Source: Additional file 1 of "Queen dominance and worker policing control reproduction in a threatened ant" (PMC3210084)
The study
The authors collected colonies of the ant Leptothorax acervorum in two mountain ranges of central Spain, where a colony may hold several mated queens but usually only one lays eggs. They kept colonies in plaster-floored plastic boxes, put them through 10 to 12 weeks of artificial hibernation, then recorded how queens and workers behaved towards each other under spring conditions (20°C/10°C). Behaviours scored were antennal boxing, mandible opening, biting, pulling, stinging or smearing, grooming and food exchange. Queens were later dissected to see which was reproductive.

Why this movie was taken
It illustrates behaviour involving queens. The caption says two queens and a worker take part, but not which ant is which. It is a single, ordinary colour view, apparently through a microscope, with no fluorescent marker. Queens in the scored observations carried thin coloured wires around the waist; whether these do is not stated. Colony, season, frame timing and scale are not given.

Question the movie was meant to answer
How do the queens behave towards each other, and how does a worker behave towards a queen?

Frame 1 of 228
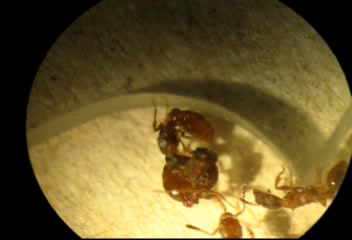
The system is a small society in which several mated *Leptothorax acervorum* queens share a nest, though in these Spanish populations usually only one lays eggs. In populations of this kind queens form hierarchies through biting and antennal boxing, and low-ranking queens may be expelled by dominant queens or by workers [PMC3990625]; workers can also treat queens unequally [PMC4813118]. Antennae carry much of the information: they touch a nestmate and sample cuticular hydrocarbons, which can signal caste and fertility. Ovaries lie in the gaster, but their activity cannot be judged from outside, which is why the queens were later dissected. The movie asks whether queens contest rank directly, and whether workers treat them differently.

At the start, two stout, dark ants are pressed together: one against the curved nest wall (the upper ant), the other nearer the workers (the lower ant). Each is flexed so that its gaster folds toward the other's head. Their bulk suits queens, though caste is not certain and I see no clear waist wire. Two slimmer, paler ants, probably workers, are close by. The one below the pair faces the lower ant, with both antennae held out to the sides, while a slender limb from the rear of the lower ant's thorax runs into the middle of its mouthparts. It is probably holding one of her hind legs, although a single frame cannot separate a grip from grooming. The second worker has its head directed toward the others but touches neither stout ant.

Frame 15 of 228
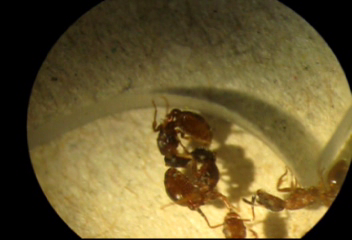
The two stout ants, probably the queens, stay locked at close quarters, and the lower one eases her gaster. Its tip, which overlapped the upper ant's head, draws off until a narrow gap opens, and a notch appears between her gaster and thorax. The dark heads lie side by side, joined by a pale shaft and by a thin limb of the upper queen, both of which reach the front of the lower queen's head. Each gaster remains curled toward the other ant's head region, a posture that could bring the sting or gland secretions to bear on a rival and favours a contest over calm food exchange. Still, I see no sting contact or secure mandible grip between them.

Late in the interval, the worker below swings an outstretched antenna onto or very near the lower ant's waist, probably to sample surface hydrocarbons. Her hind leg still runs to the front of its head; contact lasting this long without visible licking or mouthpart movement fits a hold better than grooming, though the jaws are not resolved. The other worker moves its antennae but keeps its position.

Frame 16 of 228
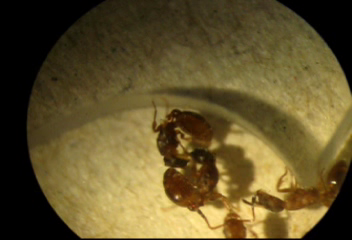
The two probable queens hold their mutual, strongly flexed posture, with no clear behavioural change over this single-frame step. Both gasters stay curled toward the other ant's head region, and the lower ant's body shifts too slightly to count as a new action. The worker below keeps its antenna at or very near the lower ant's waist and her hind leg at its mouthparts, so it is probably sampling and holding her at once, while the second worker stays put facing the group.

Keeping the abdomen bent this way takes sustained muscle contraction, so the queens are probably braced against each other. That would suit a prolonged grapple, but so brief an interval cannot exclude grooming, and I still see no sting contact or resolved mandible grip.

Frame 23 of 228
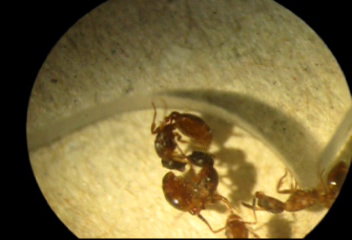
The two probable queens stay locked together, and the main change is small: the lower queen turns her head, so that its long axis lies more directly across the front of her opponent, beside the other queen's head. The thin limb of the upper queen and the pale shaft still meet at the front of the lower queen's head. She may be holding one of them in her mandibles, which would help explain why neither ant breaks away, but the jaws are not resolved and simple contact remains possible.

Both gasters stay curled forward, with no thrust or visible sting. This looks more like slow repositioning within a hold than antennal boxing, which would show repeated beating. Grooming is still not excluded, though such lasting mutual flexion makes it less likely.

The worker below keeps an antenna at or near the lower queen's waist, and her hind leg still ends at its mouthparts. It therefore seems to be restraining this queen as well as inspecting her; the second worker touches neither.

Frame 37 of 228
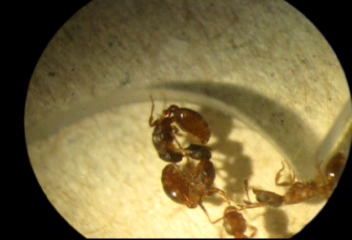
The two probable queens remain locked in their mutual hold, and this time the upper queen makes the adjustment: her head rolls and draws closer to her thorax, showing a broader surface beside the lower queen's curled gaster. From beneath it a slender appendage now extends to the lower queen's gaster, probably an antenna or foreleg testing her rival. Her thin limb still runs to the front of the lower queen's head, and such lasting contact makes a mandible hold more plausible than a passing touch, though the jaws remain unresolved. Neither gaster thrusts, and no sting or smearing is visible.

The worker below briefly breaks antennal contact with the lower queen's waist, then reaches back to it, while her hind leg stays at its mouthparts. The intermittent touching fits renewed chemical sampling during a continuous hold. This worker also lifts its other antenna high in front of the second worker's head, and the second worker extends both antennae toward the first worker's head, probably checking a nestmate. Only the first worker is in contact with a queen.

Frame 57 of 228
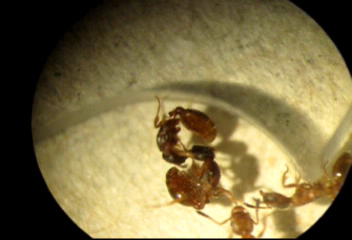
The two probable queens stay locked in their hold while the lower queen resets her brace. She swings the leg beside her gaster outward and then keeps it stretched across the floor, probably widening her stance. Both queens keep their gasters curled. The slender appendage from beneath the upper queen's head first lies against the lower queen's gaster and later curls back beside her own head, so it is probably an antenna or foreleg in use. The upper queen's thin limb still reaches the front of the lower queen's head, but no pull, thrust or sting contact is visible, so this looks like a static grapple.

The worker below lifts its near antenna off the lower queen's waist, touches it again for several frames and ends just clear of her, while her hind leg remains at its mouthparts. Its other, club-tipped antenna, raised at first, swings down across the second worker's antenna in front of that worker's head, probably as the nestmates sample each other.

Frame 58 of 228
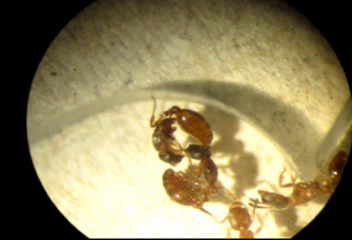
The two probable queens keep their grapple, and the upper queen's gaster now lies closer to her rival. Its tip reaches or overlaps the edge of the lower queen's dark head, where a narrow gap lay before. A queen could sting or smear gland secretion from this position, but I see no extruded sting or rubbing, and the overlap could be only apparent. The lower queen's gaster does the opposite: it stays curled but now sits slightly farther from the upper queen's head.

The worker below has its antenna back on the lower queen's waist, so it is probably sampling her again. Her hind leg still leads to its mouthparts, while the other worker stays in place without touching either queen.

The light brightens as if the lamp were being moved, so the lower queen's extended leg may simply be lost against the brighter floor.

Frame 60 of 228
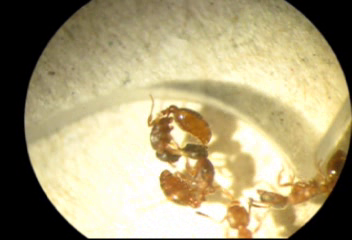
The worker below breaks off its antennal contact with the lower queen while the two probable queens hold their grapple. Its club-tipped antenna lifts off her waist and swings down and away, leaving a clear gap, while its head stays facing her. Repeated short touches like this strengthen the reading of intermittent chemical sampling of surface hydrocarbons. Withdrawing the antenna does not release her, because her hind leg still leads to the front of its head, although glare makes that limb faint here.

Both queens keep their gasters curled, and the thin limb still links the upper queen to the front of her rival's head. The upper queen's gaster tip remains beside or against that head without rubbing, thrusting or a visible sting, so the closer position I noted has not developed into recognisable stinging or smearing. The other worker stays beside the first without touching a queen.

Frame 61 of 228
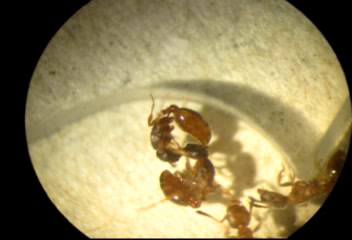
The two probable queens have not visibly changed their behaviour over this single-frame step: both stay flexed in the grapple, and the worker below keeps its antenna off the lower queen's waist. The light dims, so most of the apparent difference is not biological.

The darker image does settle one point. The lower queen's thin leg is visible again beside her gaster, stretched across the floor much as it was before the brightening, so its apparent loss was probably glare and not a withdrawn leg. A leg held out this way probably helps brace her against her opponent.

The thin appendage still reaches the front of the lower queen's head, and the upper queen's gaster tip still lies against or over that head's edge. I see no jaw closing, rubbing or extruded sting, so a static hold remains the best reading. The worker below is still joined to the lower queen by her hind leg; the second worker is not involved.

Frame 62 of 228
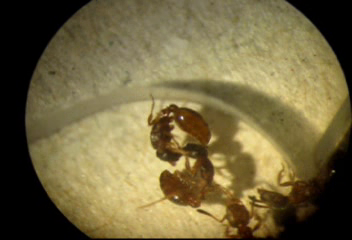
The two probable queens keep their grapple with no visible change. Both gasters stay curled, the upper queen's gaster tip remains at the edge of her rival's head, and the thin appendage still reaches the front of the lower queen's head. The lower queen's outstretched leg also keeps its position, which fits a brace within a sustained hold. I see no new pull, thrust or sting.

The worker below still faces the lower queen with its club-tipped antenna off her waist, so it has not resumed sampling her, and her hind leg still leads to its mouthparts. Darkness spreading from the edge of the view hides the rear of the other worker, but this is a loss of light, not a retreat: its head, antennae and raised leg stay in place. Only the lower queen is being held by a worker, but so short a step cannot show whether that is a preference.

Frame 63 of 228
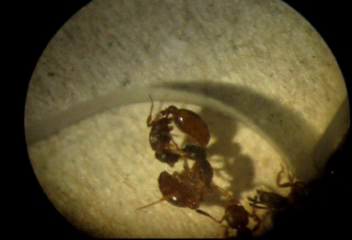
The two probable queens keep their grapple with no clear change. Both gasters remain curled, the upper queen's gaster tip still meets or overlaps the edge of her rival's head, and the thin appendage still bridges to the front of that head. The lower queen's outstretched leg also stays in place. With no rubbing, thrust or visible sting, a braced, static hold remains the best reading, though the jaws that might maintain it are still unresolved.

The worker below keeps its head toward the lower queen, with her hind leg running to its mouthparts and its club-tipped antenna just short of her waist. The gap may be slightly narrower, but the difference is too small to call renewed contact or sampling. An antenna held this close could still pick up some odour, although the heavier surface hydrocarbons are read mainly by touch or at very short range.

More of the other worker is lost in the spreading darkness, but its visible parts stay put, away from both queens.

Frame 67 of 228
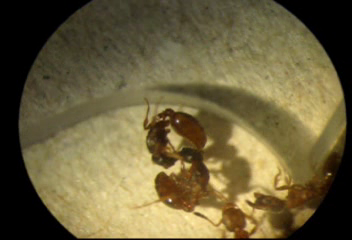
The two probable queens hold the same grapple, with both gasters curled and the thin appendage still running to the front of the lower queen's head. The upper queen's gaster tip stays at the edge of that head without thrusting or rubbing. The lower queen's outstretched leg keeps its place, so the hold is probably maintained by steady muscle tension rather than repeated attacks.

The returning light shows the other worker's thorax and, behind it, what is probably its gaster beside the nest wall, which supports the earlier reading that it was hidden and had not retreated. Its head and raised leg stay put while the antennal outline near its head shifts slightly, perhaps from small sampling movements, although overlap with the first worker's appendages makes ownership uncertain.

The worker below keeps its club-tipped antenna just short of the lower queen's waist, without clear renewed contact, while her hind leg still ends at the front of its head. I see no steady pull on that leg, and neither worker feeds a queen.

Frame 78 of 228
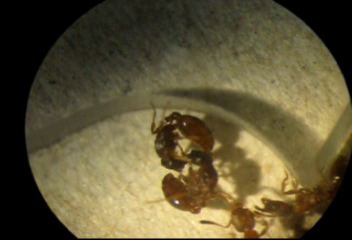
The worker below briefly samples the lower queen again while the two probable queens keep their grapple. Its club-tipped antenna closes the remaining gap, rests on or very near her waist in the middle of the interval, then swings away and ends stretched out well clear of her. The queen's hind leg stays at its mouthparts through both the touch and the withdrawal, so the antenna comes and goes while the hold does not: repeated chemical inspection seems to accompany restraint.

Within the queens' hold, the thin limb linking the upper queen to the front of her rival's head now stands out as a narrower, steeper line. She may have shifted a leg or antenna, although the jaws that would show whether it is gripped remain unresolved. Both gasters stay curled, without clear thrusting or rubbing, so the contest still looks like a braced hold with small adjustments.

The other worker's antennae separate slightly, probably as it samples its surroundings, but it touches neither queen.

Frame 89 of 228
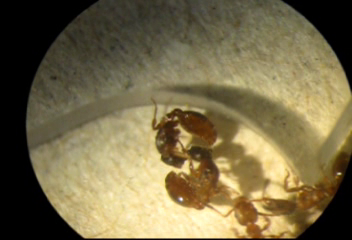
The upper queen eases her gaster away from her rival while the grapple continues. Its tip, which lay against or over the lower queen's head, lifts over the last few frames until a clear gap opens. This weakens the case for stinging or smearing, since no thrust or rubbing came before the release. The hold therefore probably depends on the head region: the pale shaft that has bridged the heads since the start is still in place. It may be an antenna or leg held in one queen's jaws, but neither its owner nor a bite is resolved. The lower queen's outstretched leg leaves the floor and folds across her gaster, so she has probably drawn it in and shifted her brace.

The worker below swings its club-tipped antenna back to the lower queen's waist or gaster base at the end, apparently resuming chemical sampling, with her hind leg still at its mouthparts. Its other antenna rises in front of the second worker's head, probably in contact with a nestmate; the second worker leaves both queens alone.

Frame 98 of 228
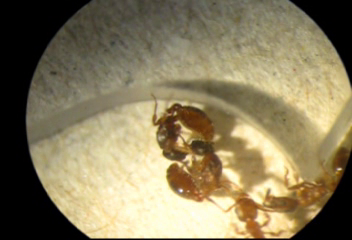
The two probable queens tighten their curl again without breaking the grapple. The upper queen's gaster, which had just eased away, drops back against the edge of the lower queen's head within a few frames, lifts briefly once more and then closes again. The lower queen's thorax rolls slightly, and her own gaster ends a little nearer the upper queen's head. The earlier release was therefore a brief easing and not the start of separation; both ants probably keep adjusting their abdominal flexion while remaining anchored at the head. The pale shaft still bridges the two heads, which fits a held antenna or leg, but the jaws stay unresolved. The returning gaster again puts the sting within reach, yet I see no rubbing or extruded sting, and the small lift and return is too slight to call a stinging thrust.

The worker below keeps one antenna at the lower queen's waist and her hind leg at its mouthparts, so probable sampling and holding continue together. Its other raised antenna dips a little in front of the second worker's head, which stays out of the contest.

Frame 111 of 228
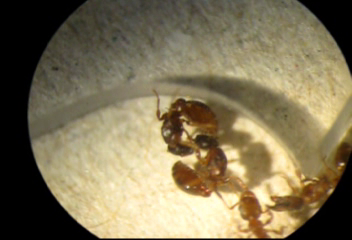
The lower queen now eases her own gaster while the grapple holds at the heads. For about the first half of the interval its tip stays close beneath the upper queen's head; then it swings quickly away, opening a clear gap, and returns partway by the end. Her legs also shift and unfold briefly between thorax and gaster, so she is probably resetting her posture. The upper queen made a similar brief release earlier, which suggests that each ant can relax its abdominal curl without ending the encounter. The pale shaft still joins the heads, supporting an anchor there, although no bite is resolved.

The upper queen's gaster stays against or over her rival's head. A pale band across it becomes sharper. The band continues the line of one of her own legs, so it may be that leg resting on the gaster, although membrane stretched between segments is also possible. I see no sting or rubbing.

The worker below keeps an antenna near the lower queen's waist and her hind leg at its mouthparts, while its other antenna drops in front of the second worker's head.

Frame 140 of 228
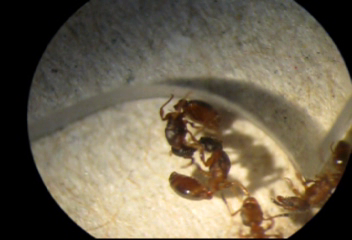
The lower queen twice tightens her abdominal curl and then relaxes it while the hold between the heads persists. Her gaster closes onto or very near the upper queen's head early on, lifts off briefly, closes again near the middle, and then swings steadily away to leave the widest gap yet, more than a third of the gaster's own length. A leg, probably hers, unfolds into that space, perhaps to push or regain footing. The pale shaft still joins the heads, so the curl is probably not what keeps the queens together. The upper queen's leg beside the wall also bends, probably resetting her brace, while her gaster stays close to her rival's head without visible stinging.

The worker's elbowed antenna lifts slightly and returns near the lower queen's waist, continuing its probable sampling. With its other antenna stretched toward the second worker, the limb joining the lower queen's rear thorax to the middle of its mouthparts now stands out clearly as her hind leg. It has stayed there through every shift of her gaster, which makes a mandible grip much more likely than grooming, though no bite or strong pull is resolved.

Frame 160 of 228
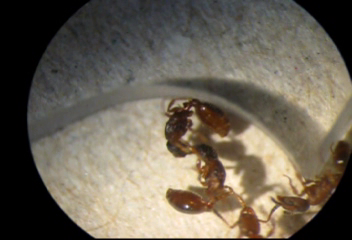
The encounter changes from a curled grapple to a stretched, linear hold. The lower queen's free leg swings out between her thorax and gaster and folds back more than once, probably seeking footing. The upper queen then uncurls her gaster well clear of her rival's head, her widest release so far, while her legs reach toward the nest wall, probably for footing. The pale shaft still bridges the heads as the lower queen's body shifts away, which strongly favours an anchor there, probably a bitten antenna or leg, though its owner is unresolved. With neither gaster at a head, stinging or smearing is unlikely at this moment.

The worker's head shifts along with the lower queen, and her hind leg, bent at the knee, still runs to its mouthparts. Moving together without losing that link supports a mandible grip; the bend suggests that the leg is held rather than pulled taut. Copper-coloured glints at her waist could be a marking wire, but shiny cuticle can look similar, so her build remains the better evidence that she is a queen.

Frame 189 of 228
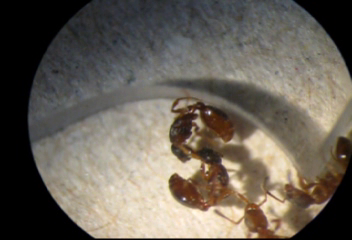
The worker keeps restraining the lower queen by a hind leg, and the leg straightens. Its antenna lifts clear of her waist early on and its other antenna rises away from the second worker, yet the slender limb still joins her rear thorax to the front of its head. With both antennae clearly elsewhere, a leg gripped in the mandibles is the best reading. The bend at the knee largely disappears as her body rotates and her waist moves away from the worker; because her thorax comes no farther from it, her own turning explains the straightening at least as well as a pull. The jaws are still unresolved.

The lower queen is thus probably anchored at both ends. Her head briefly rolls and turns, then the pale shaft between the queens stretches out again. She raises her gaster tip forward, partly restoring her curl, while a leg sweeps across it, probably seeking footing. The upper queen keeps her gaster away from her rival's head, so neither queen is visibly stinging or smearing the other.

Late on, the second worker extends an antenna toward the first worker's raised one, probably to sample a nestmate, without joining the hold.

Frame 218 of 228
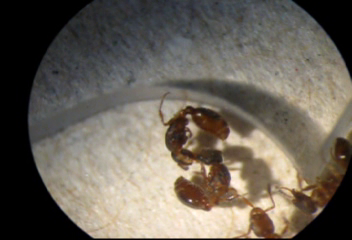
The lower queen curls toward her rival once more while the worker holds her hind leg. Her gaster swings forward until its tip almost meets the upper queen's head, stays there for several frames, then abruptly falls back. I see no rubbing or sting, so this looks like another brief bout of curling within the same hold.

The worker now probably pulls as well as holds. Its head draws back, mostly during the first two thirds of the interval, so that it ends about a tenth farther from her thorax, and the leg is straightest while her gaster is curled. A knee bend near her body then reappears, so the tension probably eases or she flexes against it. The worker's free antenna sweeps back from beside her gaster. Why it targets her is unknown; workers of this species can treat queens unequally [PMC4813118], but her reproductive state cannot be seen here.

The queens remain anchored at the heads. The upper queen's head rolls, exposing a paler surface, and comes nearly end to end with her rival's, so the pale shaft is less distinct; a bite is still unresolved. One of her limbs repeatedly bends and extends beside the wall, probably for footing.

The second worker's antennae cross the first worker's raised antenna and then separate, probably nestmate sampling; it does not join the pull.

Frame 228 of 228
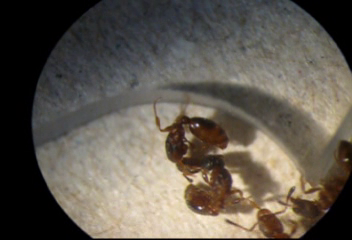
The encounter ends unresolved: the two probable queens are still joined at the heads, and the worker keeps its hold on the lower queen's hind leg. That leg still runs into the front of the worker's head, and the bent knee near the queen's body becomes clearer, so she may be flexing against the hold rather than being dragged. The worker's near antenna swings forward again toward the queen but stops well short of her waist, so the remaining link to her cannot be that antenna, which supports a mandible grip.

The lower queen's gaster rolls and draws in, probably as she resets her posture. Her rival stretches a leg between her own thorax and gaster, and a slender appendage beside the rival's head, probably an antenna or foreleg, reaches toward the lower queen's gaster. The upper queen's gaster tip moves slightly closer to the lower queen's head without clear contact. I see no sting or smearing.

Overall, the movie supports prolonged queen grappling and a worker restraining one queen throughout. It does not show who wins, which queen reproduces, or whether the worker's choice follows fertility.

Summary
In a multi-queen ant society, reproduction can be divided by contests between queens and by workers acting on particular queens. Here two stout ants, probably queens, grapple beside the nest wall from frame 1 to frame 228; real time is unknown. From the start both are strongly flexed, each with her gaster curled toward her rival's head region. Each then relaxes and restores this curl separately: the upper queen lifts off at about frame 87, returns by 98 and uncurls widely by 160; the lower queen eases at about 107, closes again near 119 and 128, opens widely by 140 and curls forward once more near 204. Through all this they stay linked at the heads by a pale shaft visible from frame 1, probably a held antenna or leg.

A worker is joined to the lower queen by one of her hind legs, which runs into its mouthparts from frame 1 to frame 228, most clearly after 140. It is probably gripping her, and its head draws back slightly between 189 and 208. Meanwhile its antenna repeatedly touches and leaves her waist, probably sampling surface hydrocarbons. A second worker exchanges antennal contact with the first but touches neither queen, and nobody breaks free.

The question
Partly. The two probable queens behave antagonistically: they hold each other in a sustained grapple, with repeated gaster curling and an apparent anchor at the heads (1 to 228). Biting is likely but unresolved, and I saw no clear antennal boxing, sting or smearing. The worker inspects the lower queen with its antenna (about 13 to 163, with breaks) and probably holds her hind leg throughout, with a possible slight pull late on. I saw no clear grooming or feeding. Castes are inferred mainly from build; copper-coloured glints at the waist could be marking wires but are not conclusive. The movie shows neither a winner nor which queen reproduces, so it cannot link the worker's target to fertility.

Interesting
1. The worker restrains only one queen, and the hold was already in place when the movie began. This could be policing, or an attempt to separate the fighters. The lasting hold is likely; whether it is selective cannot be judged from one worker. Close-up filming of marked queens across many contests, followed by dissection, would test whether workers target a particular ovarian state.

2. The worker keeps touching the queen with its antenna while apparently gripping her, and the grip outlasts each touch. Her odour might decide whether restraint continues. The repeated touching is clear; its role is a guess. Transferring hydrocarbon extracts between queens, with solvent controls, could show whether grip duration follows odour.

3. The queens curl and relax their gasters without visible stinging, while the head link persists. Curling might be a threat or leverage in a contest that limits injury. The separation of curl from hold is fairly clear; its function is uncertain. High-speed side views, injury checks and chemical swabs of rivals' heads could separate display, bracing and hidden smearing.

